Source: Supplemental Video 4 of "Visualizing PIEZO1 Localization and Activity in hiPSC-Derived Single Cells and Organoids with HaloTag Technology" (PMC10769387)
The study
The authors used CRISPR to fuse a HaloTag to both endogenous copies of PIEZO1, a mechanically activated ion channel, in human induced pluripotent stem cells (WTC-11). They differentiate these into several cell types and organoids and image the channel with fluorescent HaloTag ligands.

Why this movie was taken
To illustrate longer, fast imaging of the tagged channel in a moving cell. It shows one live, migrating neural stem cell derived from the PIEZO1-HaloTag line, with no drug treatment described. The only signal (greyscale) is JF646 HaloTag ligand, which labels PIEZO1-HaloTag and does not report calcium. TIRF microscopy was used, so only fluorescence close to the coverslip is seen. Single panel, recorded at 10 frames per second for 2 min; clock in min:s at top left. Scale bar 10 µm.

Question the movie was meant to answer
How is labelled PIEZO1 distributed in a migrating cell, and does this distribution change over time?

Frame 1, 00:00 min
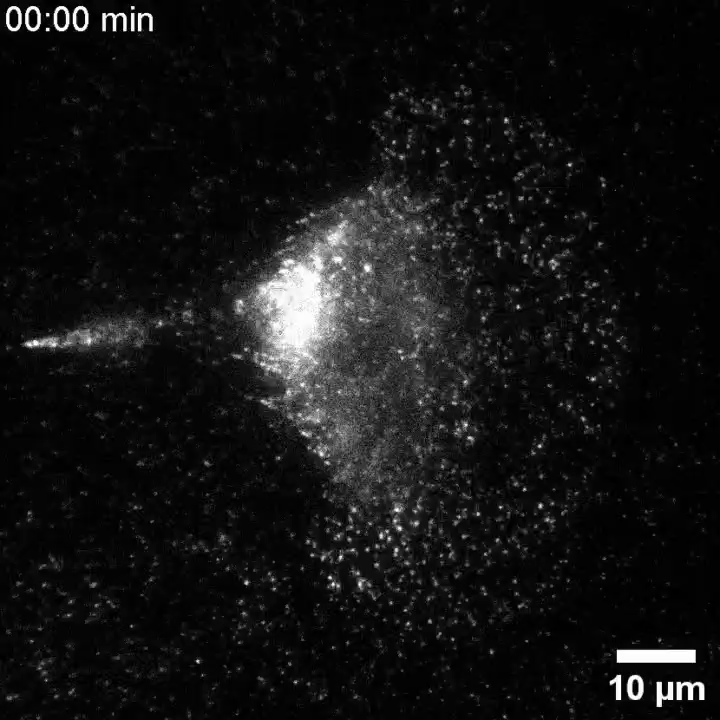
This neural stem cell is polarized for migration: it spreads a broad, thin lamella on one side and draws the opposite side into a narrow tail, so it probably advances toward the fan-shaped side, though one frame cannot show movement. Crawling cells generally push the front with actin polymerization, grip through adhesions, and pull the rear in with myosin. PIEZO1, a trimeric channel, opens under membrane tension and admits cations including calcium, which can influence contractility and adhesion turnover. Here the label reports where the channel is, not whether it is open.

PIEZO1 is already unevenly distributed. The lamella carries scattered, discrete puncta, probably single channels or small clusters in the ventral membrane. A dense accumulation fills the rear of the cell body where it narrows toward the tail, and the tail tip is also bright. Short streaks along the concave trailing flank may be channels aligned with adhesions or retraction fibres. In migrating keratinocytes, rear PIEZO1 enrichment is linked to retraction, but this patch could also include channel in ER, Golgi or endosomes close to the coverslip, or simply thicker, closely apposed cytoplasm. Sparse spots beyond the cell may be shed membrane or stuck ligand. The movie will test whether this pattern persists as the cell moves.

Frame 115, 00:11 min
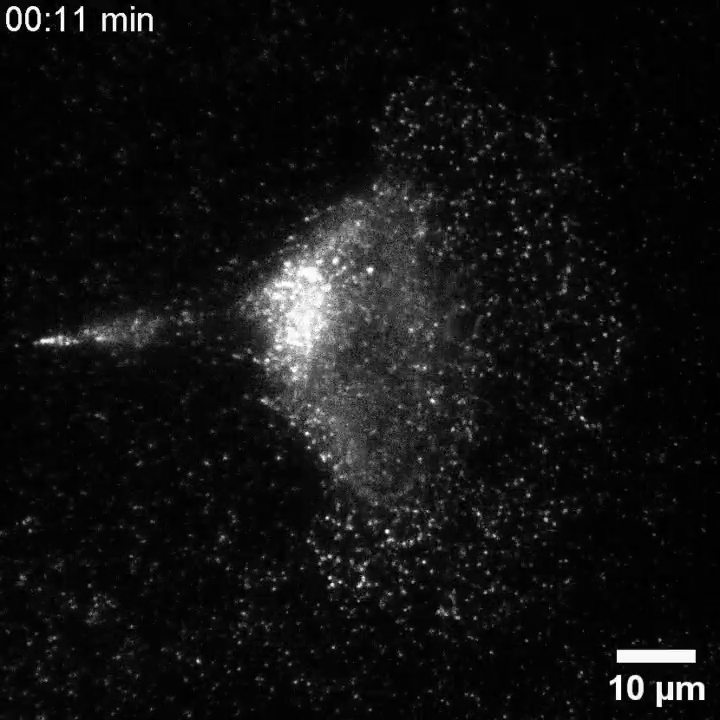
The cell is pulling in its rear, which supports the direction of travel guessed from its shape. The PIEZO1-rich tail tip moves steadily toward the cell body, about 1.5 µm in 11 s, while the outer limit of the lamellar puncta barely shifts. Retraction therefore outpaces any advance of the front here, probably as myosin contraction and tail tension overcome weakening adhesions. The tip stays bright as it moves, so its PIEZO1 is carried in with the tail rather than left behind.

The rear accumulation persists but becomes less saturated and resolves into separate puncta, and several streaks on the concave flank shorten or fade. Labelled channel may be leaving the coverslip zone on vesicles or lifting membrane, though photobleaching could also dim it. The granularity favours clusters or vesicles over thick cytoplasm alone. Lamellar puncta rearrange between frames without building up at the front, consistent with mobile channels, but individual ones cannot be followed at this spacing.

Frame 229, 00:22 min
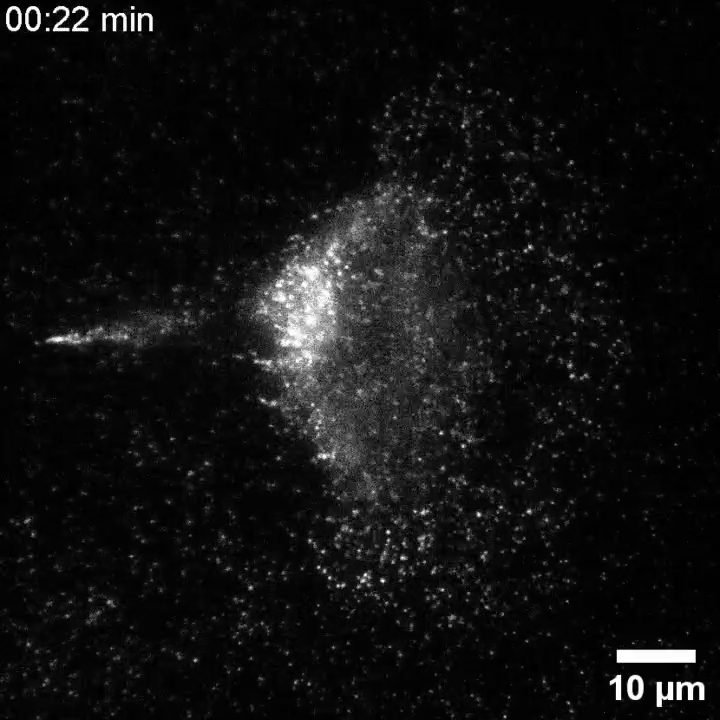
The cell keeps reeling in its tail while the front roughly holds its position. The PIEZO1-bright tail tip moves about another 1.3 µm toward the cell body in 11 s, near the earlier pace. Such steady shortening fits sustained contraction with gradual loss of grip better than the sudden snap of a single adhesion, though neither myosin nor adhesions are labelled.

Along the concave trailing flank, the PIEZO1 streak farther from the tail, which had dimmed without vanishing, brightens again for several seconds, and both streaks point outward from the cell edge toward the tail side. The earlier fading there was therefore not simply bleaching: channel-bearing membrane probably shifts within the TIRF zone, or channels regroup along retraction fibres or rear adhesions. The streaks keep their outer ends in almost the same place, which suits attached sites at an edge under pull, but does not show that the channels are open.

The rear accumulation stays with the cell body and remains granular, so this polarity is stable over 22 s even as its individual puncta rearrange. Lamellar puncta remain scattered, with no frontal build-up.

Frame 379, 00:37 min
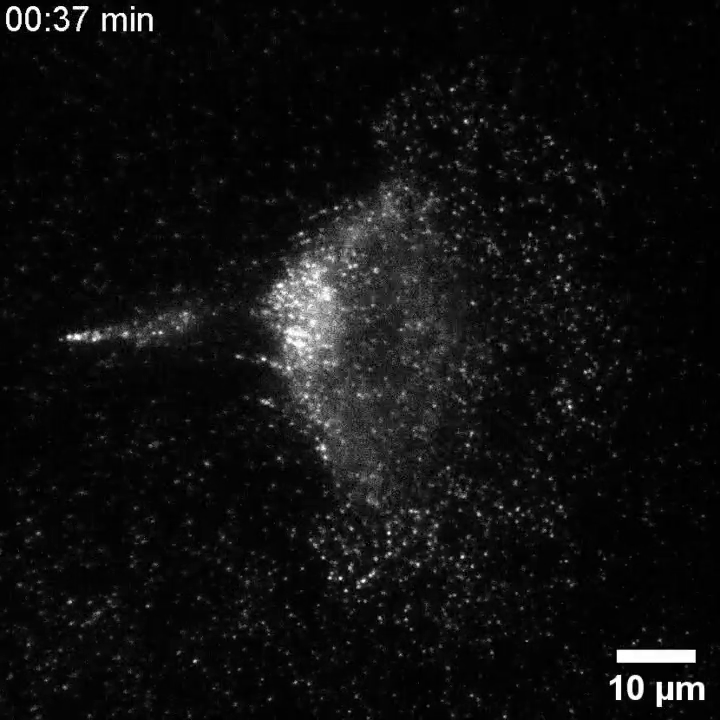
The cell continues to retract its rear, at a similar or slightly faster pace: the PIEZO1-bright tail tip travels about 2.6 µm toward the cell body in 15 s, steadily rather than in one release. The dim gap between tail and cell body remains, so that connecting stretch probably arches above the TIRF zone.

The concave trailing edge also appears to draw inward by roughly a micron. The outer ends of two PIEZO1 streaks stay nearly in place, leaving a thin, beaded line and a short detached-looking streak outside the margin. This favours retraction fibres, still held by the substrate as the edge withdraws, over channels moving freely along the edge. Short streaks also stand out along the opposite trailing flank.

The rear accumulation persists but is dimmer and more finely granular, through redistribution, lifting or bleaching. Lamellar puncta keep rearranging without clear frontal enrichment or advance, so the front–rear PIEZO1 asymmetry survives continued retraction.

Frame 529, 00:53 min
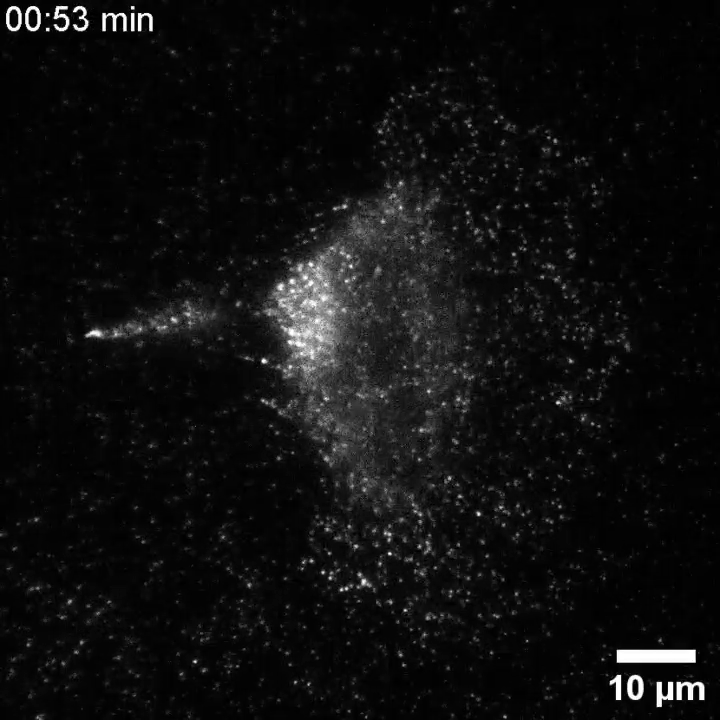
The cell is now shortening its tail as it draws it in. The PIEZO1-bright tip moves about 2.5 µm toward the cell body in 16 s, faster at the end, while the rear margin of the body advances only about 0.5 µm, so the link between them contracts by roughly 2 µm. PIEZO1 puncta in the outer few micrometres keep pace with the tip, but those farther up the tail move more slowly. This graded motion suggests that the tail compacts along its length rather than sliding as a rigid piece, probably by contraction and membrane folding as distal grip weakens. The dim gap narrows, perhaps also because the raised stretch lowers into the TIRF zone. A faint spot that had led the bright tip merges with it, so the tip becomes more compact.

The outer end of the beaded fibre on the concave flank stays in place, further support for an attached retraction fibre. On the opposite flank, short streaks now stand just outside the margin as that edge withdraws by somewhat under a micron.

Rear PIEZO1 resolves into distinct, rounded puncta, consistent with clusters or vesicles. The lamella shows no clear advance or frontal enrichment.

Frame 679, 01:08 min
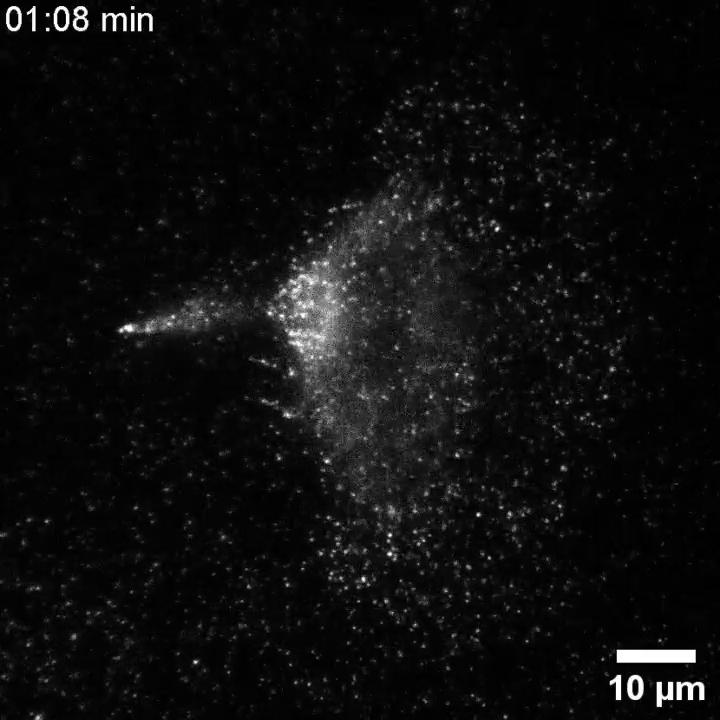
The cell's tail retraction speeds up sharply but stays smooth: the PIEZO1-bright tip travels about 4.4 µm toward the cell body in 15 s, against roughly 2.5 µm in the previous 16 s, with no sudden release. Most of the rise comes in the first several seconds, and the faster pace then holds. The body margin advances only about half a micron, so the tip closes on it by nearly 4 µm. Puncta in the outer tail keep up with the tip while those farther in lag, so the tail keeps compacting along its length; the visible tail loses less length because signal also fills the dim gap. Grip at the tip is probably low by now. PIEZO1 remains concentrated there, so most of it travels with the membrane.

The concave flank draws in, leaving two PIEZO1-beaded fibres more clearly exposed outside the margin. They begin to behave differently. The fibre farther from the tail keeps its outer end fixed. On the one nearer the tail, beads and the faint outermost signal drift inward at roughly 0.1 µm/s around a brighter bead that stays put, so channels are probably moving along a fibre that is still attached, or part of it is shortening.

The rear accumulation is dimmer and finer-grained but still the densest region of the body; the lamella shows no clear advance or frontal build-up.

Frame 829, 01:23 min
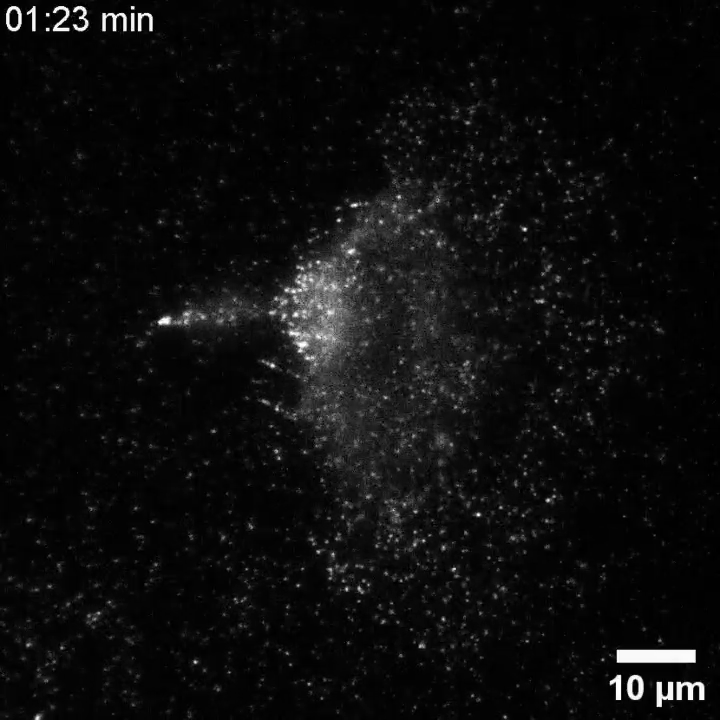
The cell is still reeling in its tail, now slightly faster: the PIEZO1-bright tip moves about 5 µm toward the cell body in 15 s, smoothly. With the dim gap almost closed and the rear of the body shifting by at most about 0.5 µm, nearly all of this movement is now shortening against the body. Puncta behind the tip still move inward, but more slowly the closer they lie to the body. The shaft narrows and dims while the tip stays compact and bright, so membrane is probably being absorbed into the body or lifting out of the TIRF zone, with tip PIEZO1 carried along.

The concave flank withdraws a little further, exposing more of both retraction fibres. The fibre farther from the tail keeps its outer bead fixed, with a fainter spot farther out, while a bright cluster near its base appears to move about 1.5 µm outward and then stops. On the fibre nearer the tail, the faint outermost signal pulls in to the stationary bright bead, and PIEZO1 then starts to slide from that bead toward the body. Channels or short membrane segments therefore probably shift in both directions along fibres whose ends are still held.

Rounded puncta and short streaks still crowd the rear margin, preserving the polarity despite dimming. A few puncta lie farther forward, but too sparsely to establish frontal advance.

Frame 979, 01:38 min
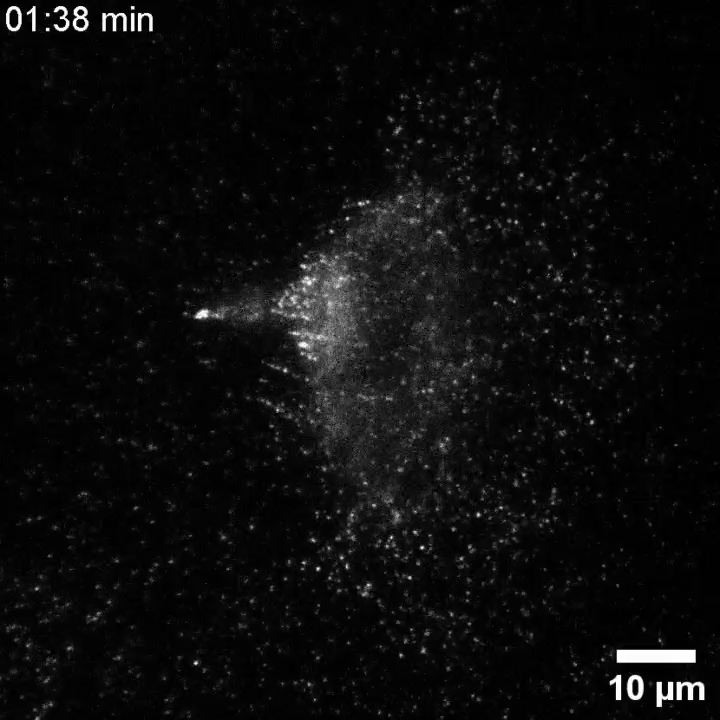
The cell keeps shortening its tail against a nearly stationary body, but the acceleration has ended. The PIEZO1-bright tip covers about 5 µm in 15 s, much as before, moving fastest at the start, near 0.39 µm/s, and easing to about 0.29 µm/s. The visible tail falls from about 14 to 9 µm. Perhaps contraction is relaxing slightly, or the short tail is meeting more resistance near the body. The shaft loses distinct puncta and becomes a hazy cone, suggesting that it thickens or lifts as membrane is drawn in. The tip stays compact and bright, so PIEZO1 is still carried rather than shed in bulk.

At the rear margin beside the tail, on the concave side, several parallel, outward-pointing streaks stand out among the rounded puncta. These are probably channels aligned along fibres or adhesions under pull, but their orientation does not report opening. The two older retraction fibres keep faint outer spots in place, so both probably remain anchored. On the one nearer the tail, however, the bright PIEZO1 streak slides about 2 µm toward the body and separates from its outer spot. The rear bias persists while fading, and the front shows no clear advance.

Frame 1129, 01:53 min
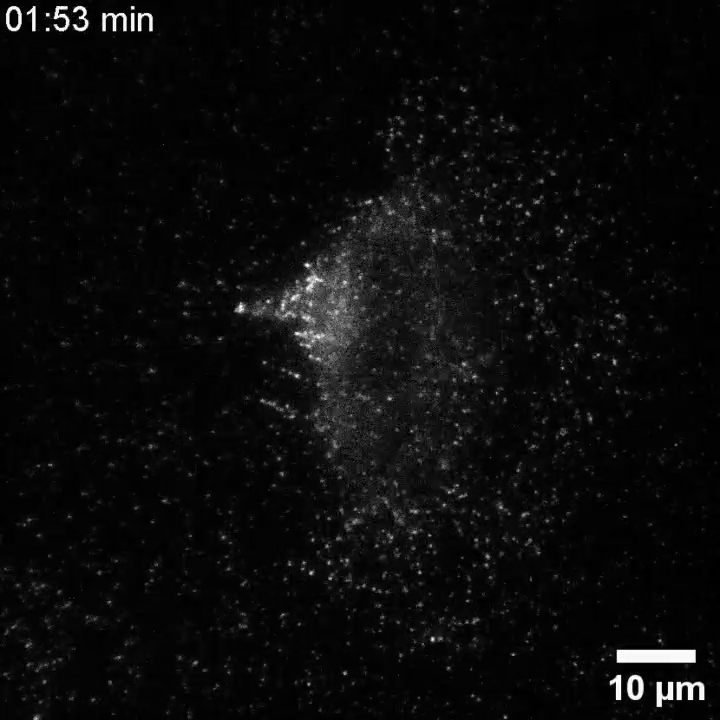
The cell nearly finishes absorbing its tail, without stalling. The PIEZO1-bright tip covers about another 5 µm in 15 s, recovering to about 0.37 µm/s before easing in the last few seconds, and the visible tail shortens from about 9 to 5 µm while the body margin hardly moves. The earlier slowing therefore did not mark a lasting loss of contraction.

The tip becomes smaller and dimmer, so its PIEZO1 is probably spreading into the merging membrane or leaving the TIRF zone, with some bleaching. The hazy tail resolves again into puncta, suggesting that the haze was temporarily raised or thicker membrane rather than lost channel clusters.

Streaks persist at the concave rear margin, and puncta still crowd around the tail base. The older fibre farther from the tail keeps its outer end in place. On the nearer one, the bright PIEZO1 streak slides another 2 µm or so toward the body and leaves a single spot at the old outer end, so the fibre looks divided because channels or membrane are being drawn inward from an anchored end. Over nearly two minutes, PIEZO1 stays rear-biased even as its local clusters rearrange; the front shows no clear advance, so the visible movement is mainly rear retraction.

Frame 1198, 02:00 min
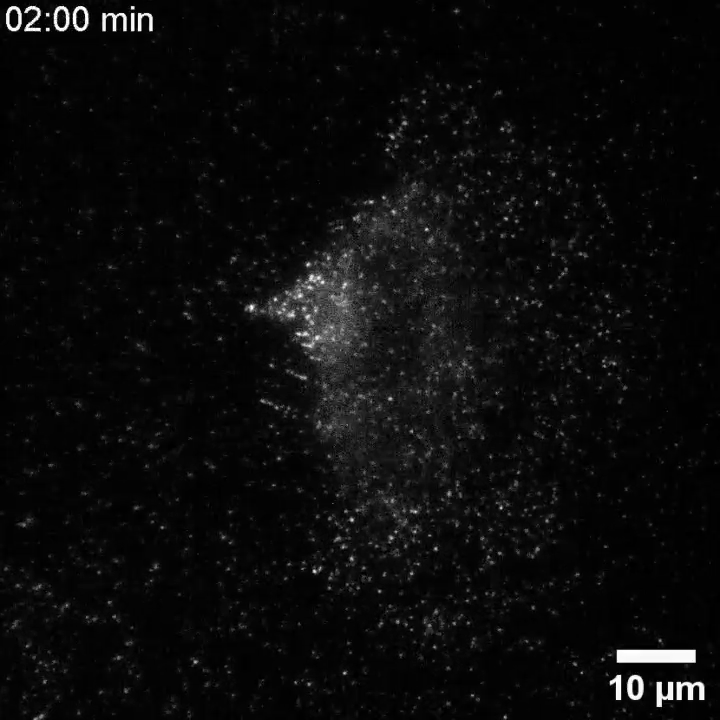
The cell has almost finished absorbing its tail, and retraction now slows clearly. The PIEZO1-bright tip moves about 1.3 µm in 7 s, against roughly 2.3 µm expected at the previous pace, with most of the travel in the first few seconds. The remaining stub is only about 3–4 µm long and merges into a blunt, cone-shaped rear, so there is little tail left to shorten. Resistance from the body or easing contraction could both slow it.

Rounded PIEZO1 puncta fill this cone. The tail's remaining puncta converge on the body margin, consistent with tail channel clusters joining the rear pool, though their fate inside it cannot be resolved. The farther retraction fibre keeps its outer end. On the nearer fibre, the bright streak continues to slide toward the body, and the spot at its outer end, fixed until now, also moves inward by about 1 µm. That anchor has therefore probably begun to give way.

The front shows no clear advance. Across two minutes, PIEZO1 stays concentrated at the rear while its local arrangement keeps changing as the tail retracts. That association does not show that the channel drives retraction.

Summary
A migrating cell must release and pull in its rear, generally through myosin contraction and adhesion turnover. This neural stem cell mainly retracts its tail while its broad lamella shows no clear advance. PIEZO1, a tension-gated cation channel, is dense at the cell-body rear and tail tip and scattered as puncta in the lamella.

The tail tip moves about 28 µm toward the body in two minutes. It starts at roughly 0.13 µm/s (00:00–00:22), speeds up most sharply between about 00:50 and 01:00, and averages about 0.33 µm/s from 01:08 to 01:53. The rear body margin advances only about 3 µm, mostly in the first minute. Most of the tip's travel is therefore shortening of the tail: outer puncta keep pace with the tip while inner ones lag, until a short stub remains at 02:00 and retraction slows. Both trailing flanks also withdraw, exposing PIEZO1-beaded fibres. Sustained contraction with falling grip probably explains the smooth retraction, but the movie labels neither force nor adhesions.

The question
The movie answers this partly. Near the coverslip, labelled PIEZO1 is rear-biased: dense in the rear body and tail tip, with separate puncta in the lamella (00:00, 00:22). This broad polarity persists to 02:00, without clear frontal enrichment, and resembles the rear enrichment reported in single migrating keratinocytes [PMC8577841]. The local distribution does change: the tip's PIEZO1 travels inward with the tail (00:22, 01:08, 01:38), flank fibres become exposed (00:37 onward), and tail and rear puncta merge into one cone (02:00). The rear signal falls by about two thirds, proportionally more than the lamella's. The body signal of another neural stem cell in the study, whose outline changes little, falls by a similar fraction in two minutes. Bleaching could thus explain most of the dimming, and it gives no good evidence that PIEZO1 leaves the rear. TIRF misses upper membranes, one cell cannot establish generality, and the label reports neither channel opening nor plasma-membrane insertion.

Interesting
1. The tail accelerates about two-and-a-half-fold without a sudden snap, and compacts along its length rather than sliding as a rigid piece. Grip may fail progressively, or contraction may increase. The acceleration is clear; its cause is uncertain. Imaging paxillin and myosin together, with traction-force microscopy, would separate these, and PIEZO1 knockout would test whether the channel contributes.

2. Two flank fibres keep PIEZO1 as the cell edge withdraws, but behave differently. The one farther from the tail holds its outer end throughout. On the nearer one, beads drift inward from about 01:00, and a bright streak slides toward the body at roughly 0.13 µm/s from about 01:15, well below the tail tip's speed; its outer spot moves only after 01:53. These are probably retraction fibres, one of them giving way. Other work finds PIEZO1 calcium flickers enriched near force-bearing adhesions although the channel diffuses widely [PMC6685976], so their ends are plausible sites of activity, which this label cannot show. A membrane dye, an adhesion marker and local calcium imaging could test this.

3. The tail tip keeps a compact PIEZO1 focus over most of its journey, dimming near the end, and the path it vacates holds no more stationary spots than the nearby coverslip. Channel is therefore mostly carried in, not shed in detectable amounts. The focus could be a channel cluster, trapped vesicles or folded membrane; selective enrichment is not shown. Normalizing to a membrane marker, labelling surface channels with an impermeant ligand and tracking single particles would distinguish these.

